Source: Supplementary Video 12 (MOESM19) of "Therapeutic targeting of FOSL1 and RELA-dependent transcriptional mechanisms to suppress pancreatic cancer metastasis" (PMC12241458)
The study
The authors ask how an inflammatory signal (TNFα, acting through NF-κB) and a growth factor signal (EGF, acting through MAPK) affect gene regulation and motility in human pancreatic ductal adenocarcinoma cell lines, using sequencing and single-cell tracking of cultured cells.

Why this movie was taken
It belongs to the single-cell tracking migration assay, here on HPAFII cells treated with TNFα and EGF together. A separate movie shows vehicle-treated HPAFII cells. Single panel: grey to white signal on black, with coloured outlines around detected objects and coloured lines that appear to be their tracks from the authors' automated tracking software. Colours probably only tell tracked objects apart; the text available does not explain them or name the fluorescent label. 145 frames. The paper states one image every 15 min over 48 h for AsPC-1 cells; the interval for this movie is not stated, and 145 frames at 15 min would be about 36 h. No clock or scale bar is visible in the frames seen.

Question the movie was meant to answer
How do HPAFII cells move, individually and in groups, during combined TNFα and EGF treatment?

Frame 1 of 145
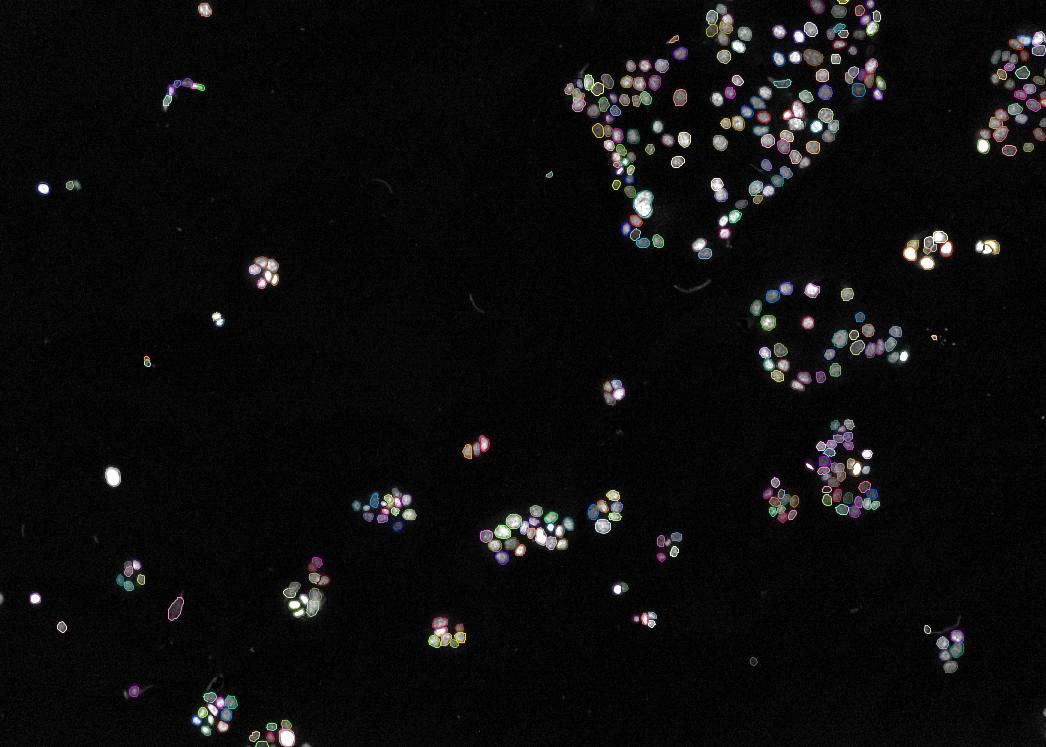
HPAFII is an epithelial pancreatic cancer line, known from other work to carry mutant KRAS and to grow as cohesive islands held together by E-cadherin junctions. The separate, rounded signals are probably nuclei, so each outline would stand for one cell, while cell borders and protrusions stay unseen. In such cells, TNFα generally acts through its receptor and IKK to send NF-κB into the nucleus, and EGF drives RAS–MAPK signalling, which can loosen junctions and speed up actin-based crawling. The experiment asks whether the two together make cells migrate, and whether they do so as connected sheets or by breaking away.

At the start, most cells sit in colonies, from a handful of nuclei to one island of more than a hundred, with few cells alone. Small colonies pack their nuclei almost touching, as expected of compact, poorly spread cells. In the largest island and the ring-shaped colony below it, nuclei line the rim and lie far apart inside, so the interior holds either broad, flat cells or cell-free gaps; this signal cannot tell which. The brightest compact objects could be mitotic, dying or simply strongly labelled cells. No tracks have accumulated, so this frame gives a starting arrangement and says nothing yet about motility.

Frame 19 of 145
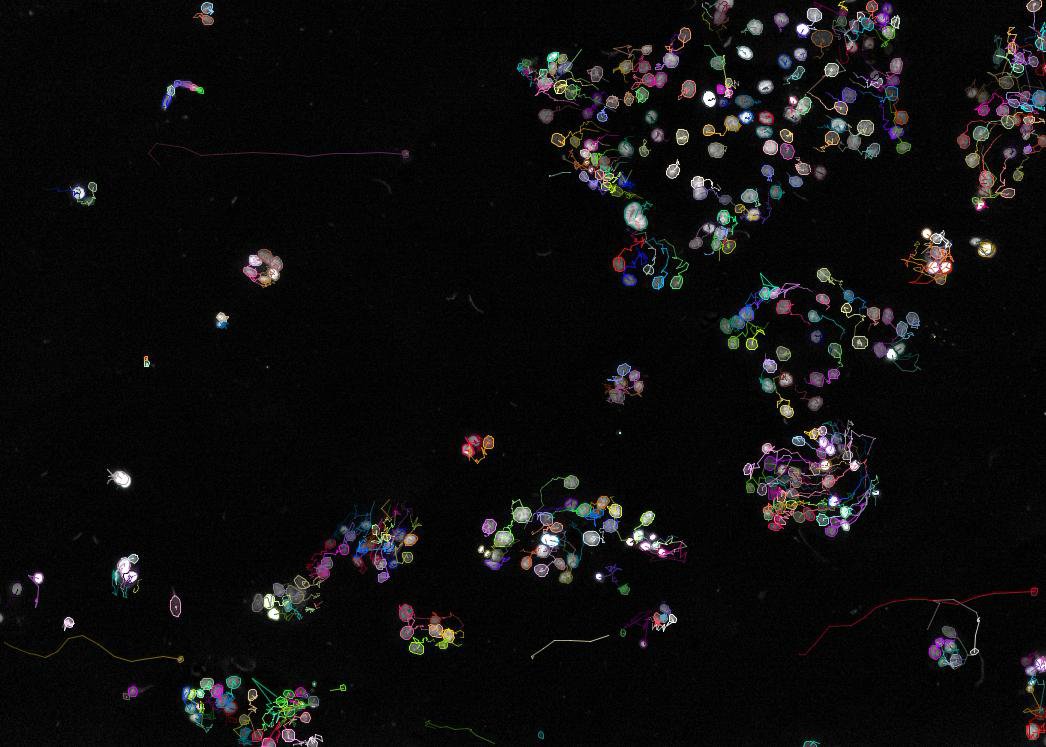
The HPAFII cells are moving mostly as connected groups: colonies spread and fuse, with little sign of cells scattering from them. In the largest island, rim cells have longer, outward tracks while many interior cells barely shift, so the free edge advances, probably through rim-cell protrusions pulling on neighbours through intact junctions. In the two neighbouring colonies below the ring-shaped one, nuclei streamed together along parallel, curved paths and formed one rounded colony early in the interval. Clusters to their left also joined into longer groups. Some small clusters hardly moved, so the response is uneven.

Nuclei in many colonies now sit farther apart, consistent with cells flattening. EGF–MAPK signalling could drive this crawling, with TNFα contributing, but this movie alone cannot separate either from ordinary spreading. The few long, isolated tracks all run mainly the same way and outpace colony cells, so they are probably drifting cells or debris rather than the fastest migrants.

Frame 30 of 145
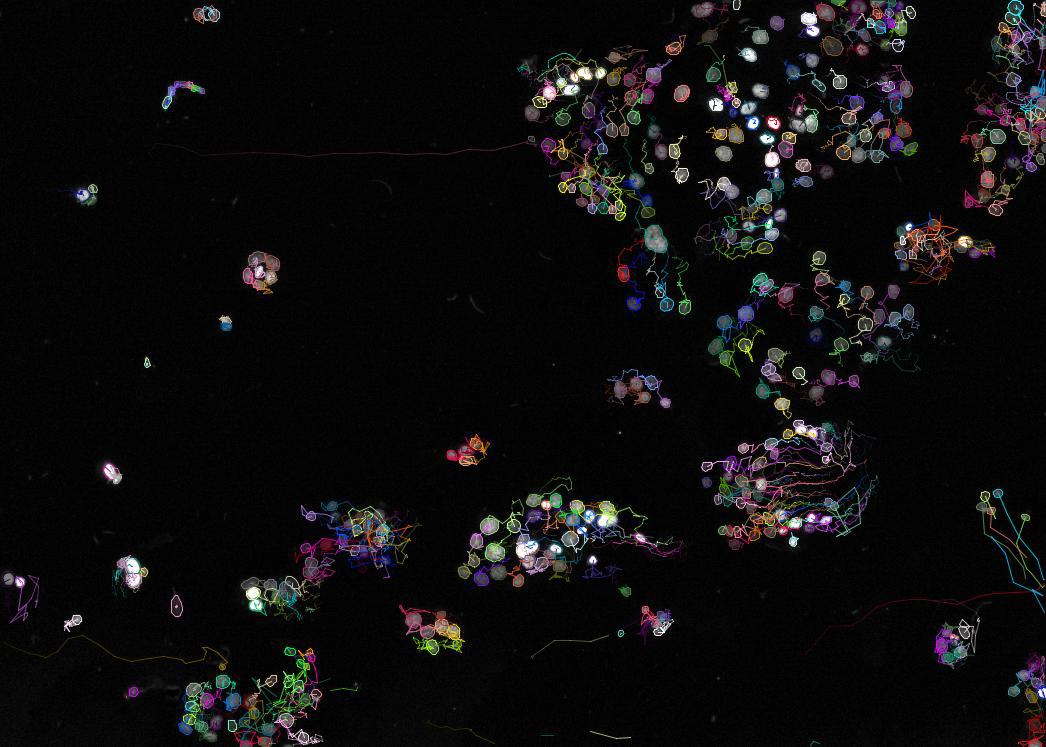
The round colony formed earlier is now moving across the dish as one body. Its nuclei follow nearly parallel paths away from the old rear side, which empties behind them, while the front fans out. Shared direction without lost neighbours suggests front-to-rear polarity passed through junctions, with leading cells probably pulling and the rear retracting. Below the largest island, a small file of cells advances, followed by a very large, lumpy nuclear signal, either a multinucleate cell or unresolved neighbours. Several small colonies still barely move.

In the ring-shaped colony, one nucleus brightened, became a close bright pair and then separated into dimmer nuclei, so it probably divided; at least some bright objects are mitotic.

Late in the interval, about five cells entered together on parallel paths, several times faster than the colonies, so drift competes with crawling. One earlier isolated runner, clearly smaller than the nuclei around it, stopped at the largest island, through capture or contact arrest; its size favours debris or a cell fragment, but its identity remains open.

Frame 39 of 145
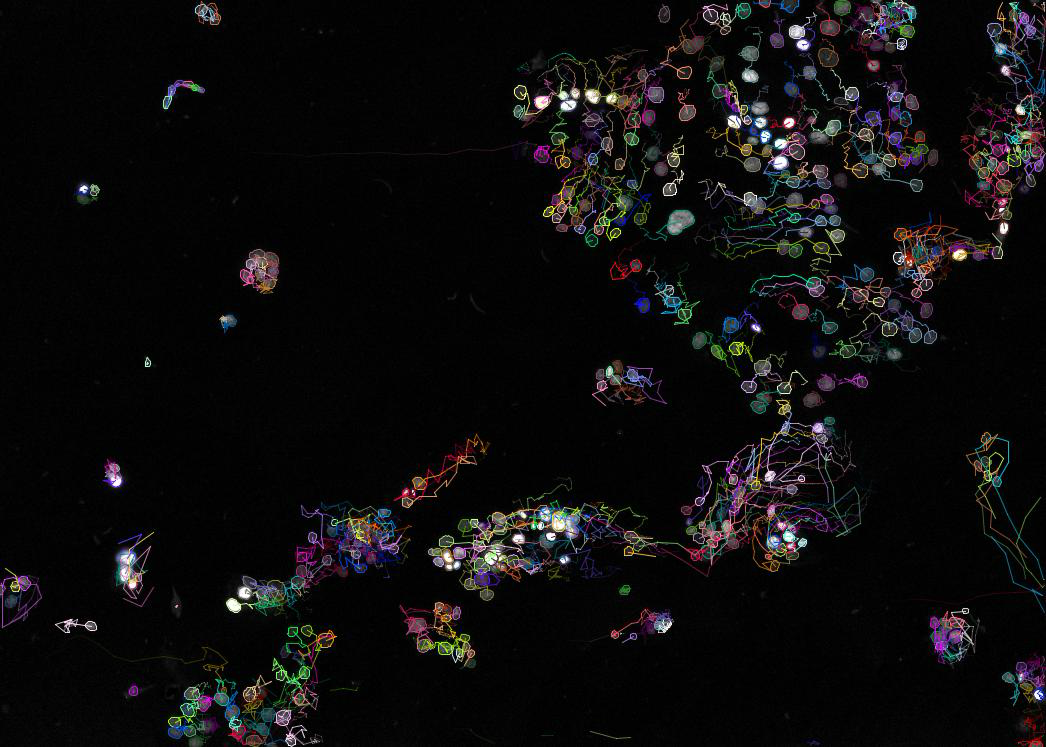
The travelling colony is losing its single direction: leading cells have turned and crossed towards the elongated colony beside it, nearly closing the gap, while other nuclei gather in a dense knot behind and a few remain at the upper edge. Cells probably still follow neighbours locally, with contacts and competing leaders steering subgroups differently.

Parallel streaming has also appeared along the lower side of the largest island and upper ring-shaped colony, where cells move together towards the compact colony beside them. A small cluster elongated and travelled as a short file, so even a few cells can migrate collectively. The isolated clusters farthest from the islands hardly move.

The giant nucleus moved back towards the largest island rather than following the file, as I had suggested. The rapid newcomers slowed, turned and stayed together, so they may have attached or be crawling rather than simply drifting. Near the ring-shaped colony's lower edge, a bright nucleus became a close pair, probably another division.

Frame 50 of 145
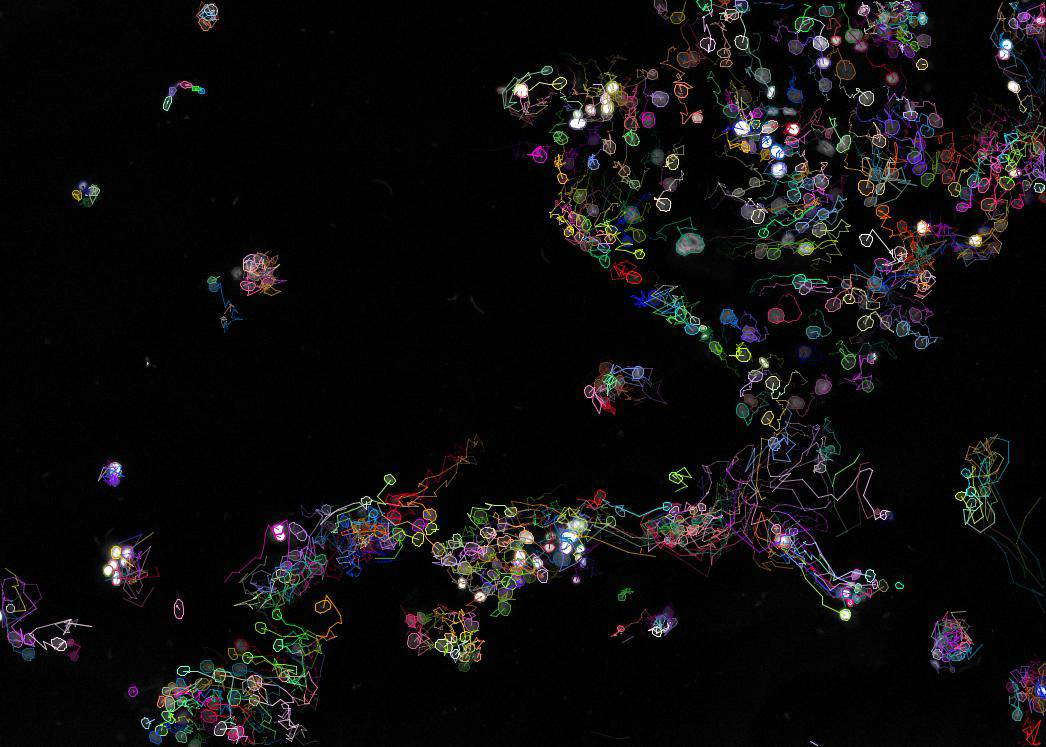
The travelling colony has pulled apart, which supports the idea of competing subgroups. One group kept crossing toward the elongated colony and now almost touches it. The dense knot first tightened, then, late in the interval, streamed the opposite way as a narrow file, with a bright nucleus trailing between them. A few cells were left near the upper edge or moved off alone. Opposing traction probably overcame the junctions joining the halves, while each half held together; so cohesion is strong but not absolute.

Elsewhere, fusion continues. The small file has joined the colony ahead of it, and the compact colony beside the largest island has spread until its cells bridge toward both that island and the colony at its far side. One cell from a nearly still isolated pair has moved close to the neighbouring cluster, so distant cells can become motile too. The rapid newcomers stayed together and shifted little, favouring attachment over drift. Whether TNFα, EGF or both loosen junctions here needs the other treatments.

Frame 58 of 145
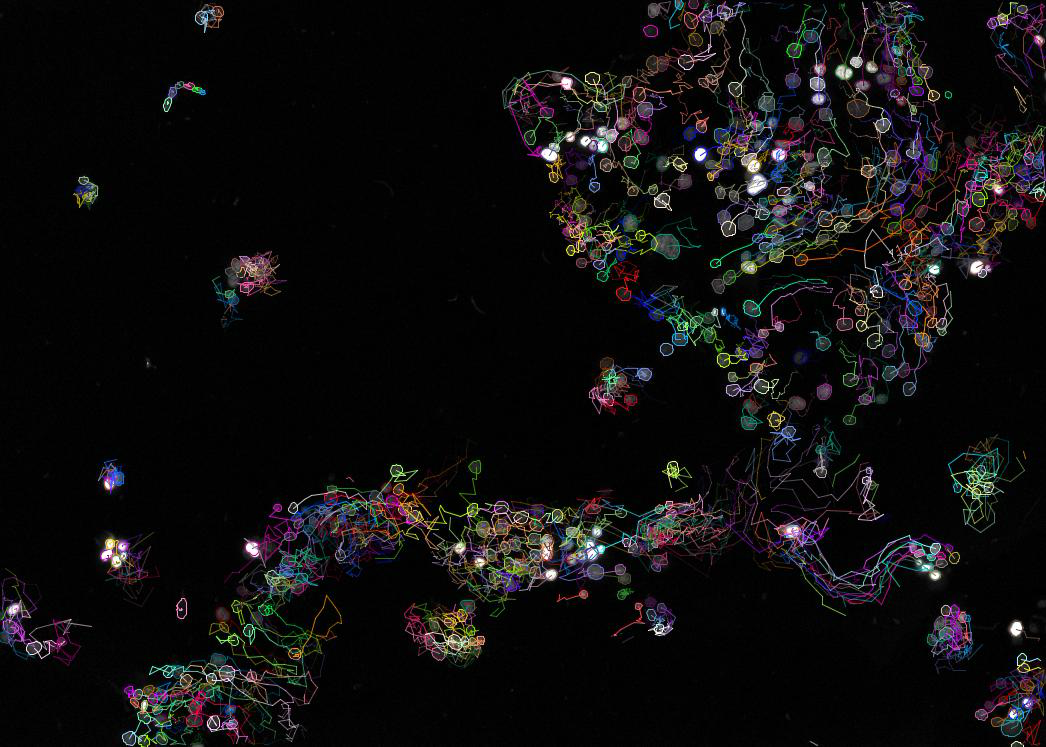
The largest island now behaves like a flowing sheet. Cells on its side nearest the compact neighbour move together toward the lower edge, while those along its lower side and the upper ring-shaped colony stream inward, toward the giant nucleus. That inward stream reverses the direction I described earlier and becomes strongest late in the interval. Isolated clusters stay put, so this is not field drift. Junction-linked cells are probably realigning polarity after fusion, with neighbours steering one another, and the sparse interior may give them room. The giant nucleus shifts the same way, perhaps carried along.

The small file that broke from the travelling colony has curved upward and remains together, while the bright nucleus behind it barely moves. Cohesion therefore survives a sharp turn, but not every cell follows. At the other end, the elongated colony has nearly bridged to its neighbour.

In the ring-shaped colony, at least three nuclei in turn condensed, brightened and became close pairs that then dimmed and moved apart, so several cells probably divide here while the sheet around them keeps flowing.

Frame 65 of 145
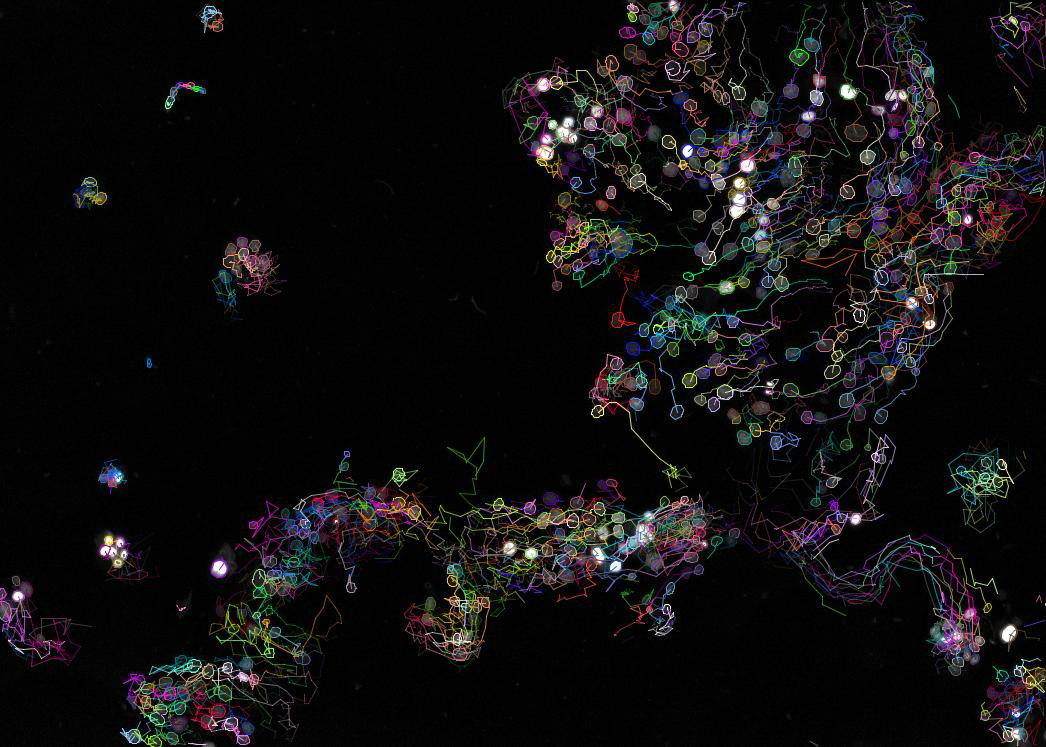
The largest island and ring-shaped colony now circulate as one fused sheet. Cells descend the side nearest the compact neighbour, turn along the lower part, and stream across the sparse interior toward the opposite rim, where the giant nucleus also shifts outward. Two bright nuclei ride down that side with the rest. The flow persists in the same direction, suggesting neighbours keep aligning polarity through junctions while room inside lets the stream continue.

The breakaway file swung from its upward course down to a compact cluster early in the interval and mixed with it, so a separated group can rejoin. Below the elongated colony, another compact cluster stretched toward it and now bridges the gap.

One cell left its spot between the islands, crossed open space on a nearly straight path, and stopped at a small cluster. Individual migration is therefore possible, probably by active crawling because nearby cells did not share its course. The isolated clusters still barely move.

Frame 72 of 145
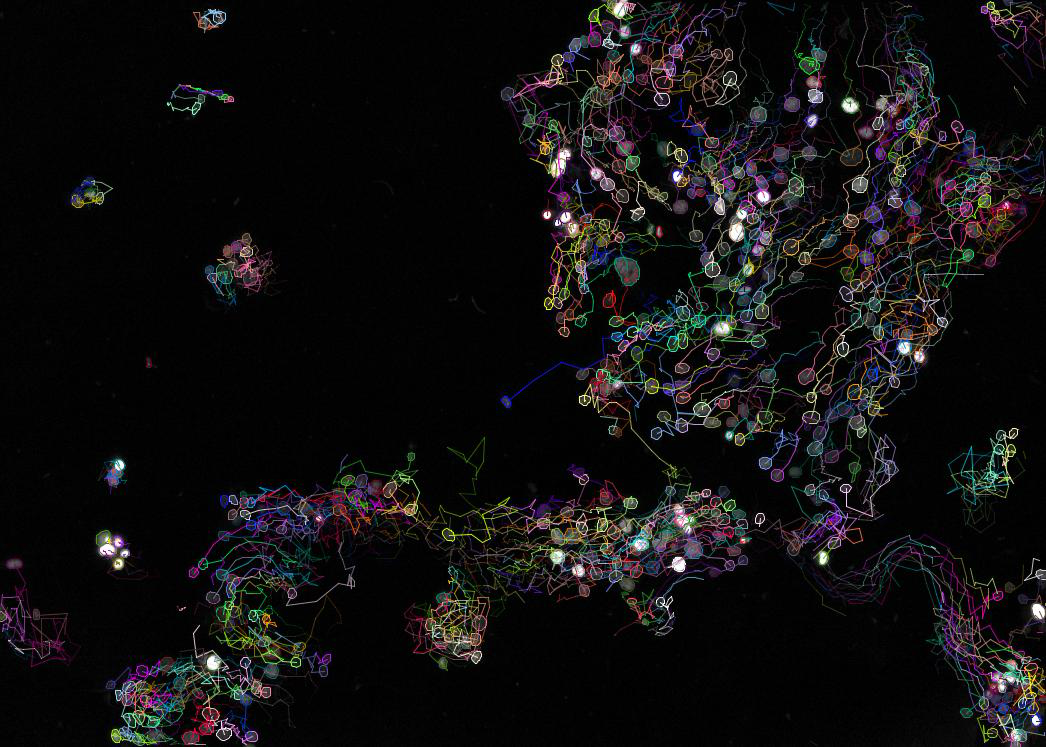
The fused sheet keeps circulating. Cells still descend the side nearest the compact neighbour, but now some spill past the lower edge and almost reach the small group below. On the opposite rim, cells have turned to run down the edge, narrowing the notch between the two lobes. The giant nucleus follows them rather than continuing outward, suggesting it is being carried or is aligning with its neighbours.

Near the notch, one cell leaves the sheet and crosses open space in a few large steps while nearby cells stay together. It has probably lost or escaped its junctions and crawls alone, although simple detachment is possible.

The long fused chain is being pulled in two directions: its far end advances toward the islands, the arched end streams the other way, and nuclei thin out between them. The link to the compact cluster below also empties, so contact does not ensure lasting fusion. Meanwhile, the former breakaway file and its host cluster move on together into the corner colony.

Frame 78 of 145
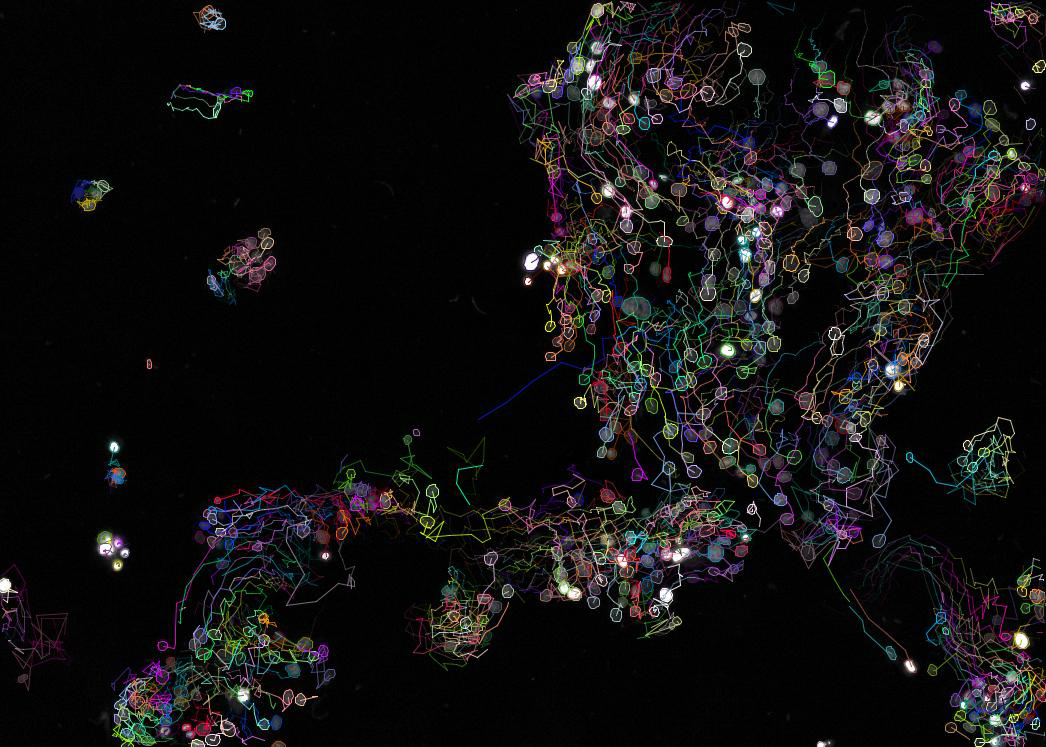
The fused sheet has shifted from circulating to draining toward its lower edge. Cells that had been crossing the interior now turn downward, the giant nucleus travels the same way, and the leading cells almost bridge the space to the elongated chain below. Junction-linked neighbours are probably realigning along a new outlet, since the isolated clusters show no comparable drift. On the outer rim, a few very bright nuclei move down together and gather at the edge; whether they are mitotic, dying or loosely attached is unclear.

Below the sheet, a bright cell leaves the small group and crosses open space at a steady pace toward the corner colony, with a dimmer nucleus close behind late in the interval. This looks more like active migration than a single detachment event.

The lone cell that left the notch disappeared after another large step, so detachment or death now seems likelier than the solitary crawling I proposed. The chain's middle stays sparse, while its arched end streams down toward the corner cluster.

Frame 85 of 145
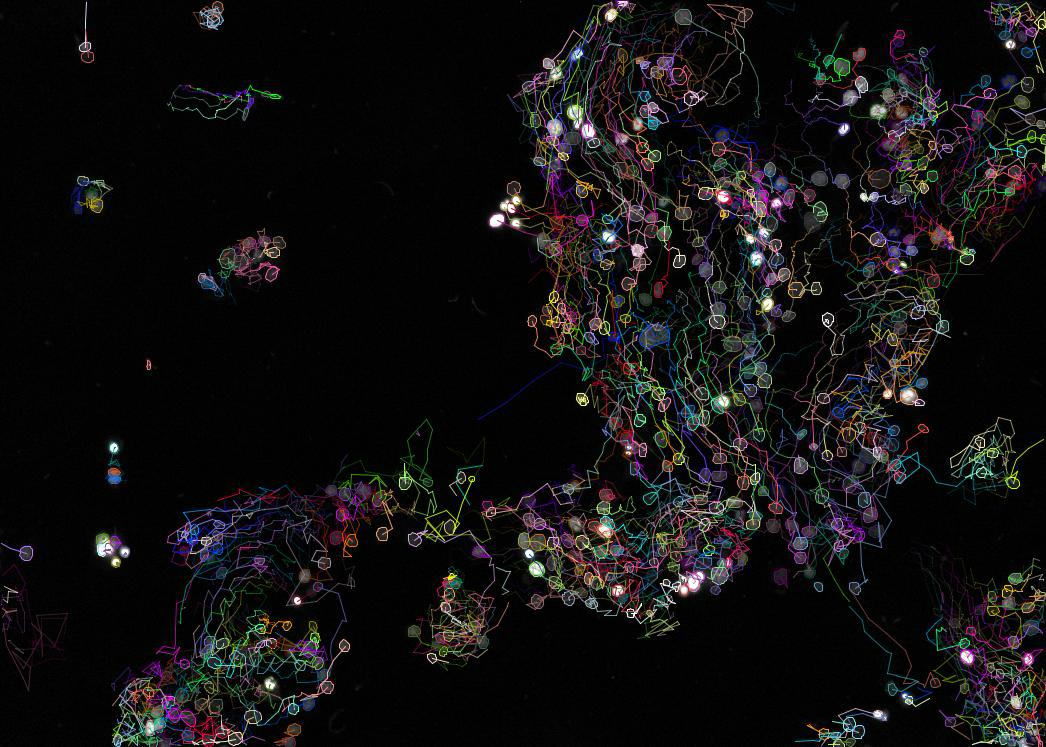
The fused sheet keeps draining along its lower outlet and has now met the near end of the chain, leaving almost no gap between their nuclei. Long parallel paths run from the upper outer rim to this contact, and the giant nucleus continues down with its neighbours, so alignment is holding across many cell diameters. The chain's lower edge hardly advances, suggesting that the arriving cells merge with it without yet pushing it along. Its middle stays sparse.

The very bright rim nuclei first swing inward together, then move out into open space as a clump. This back-and-forth favours rounded, loosely tethered cells, perhaps dying or extruded, over mitotic cells, because they stay bright without resolving into pairs.

The pair crossing toward the corner colony slows short of it, while a small group enters from below and nearly meets them. Separated cells can therefore lose their heading, which weakens the idea of steady directed migration toward that colony.

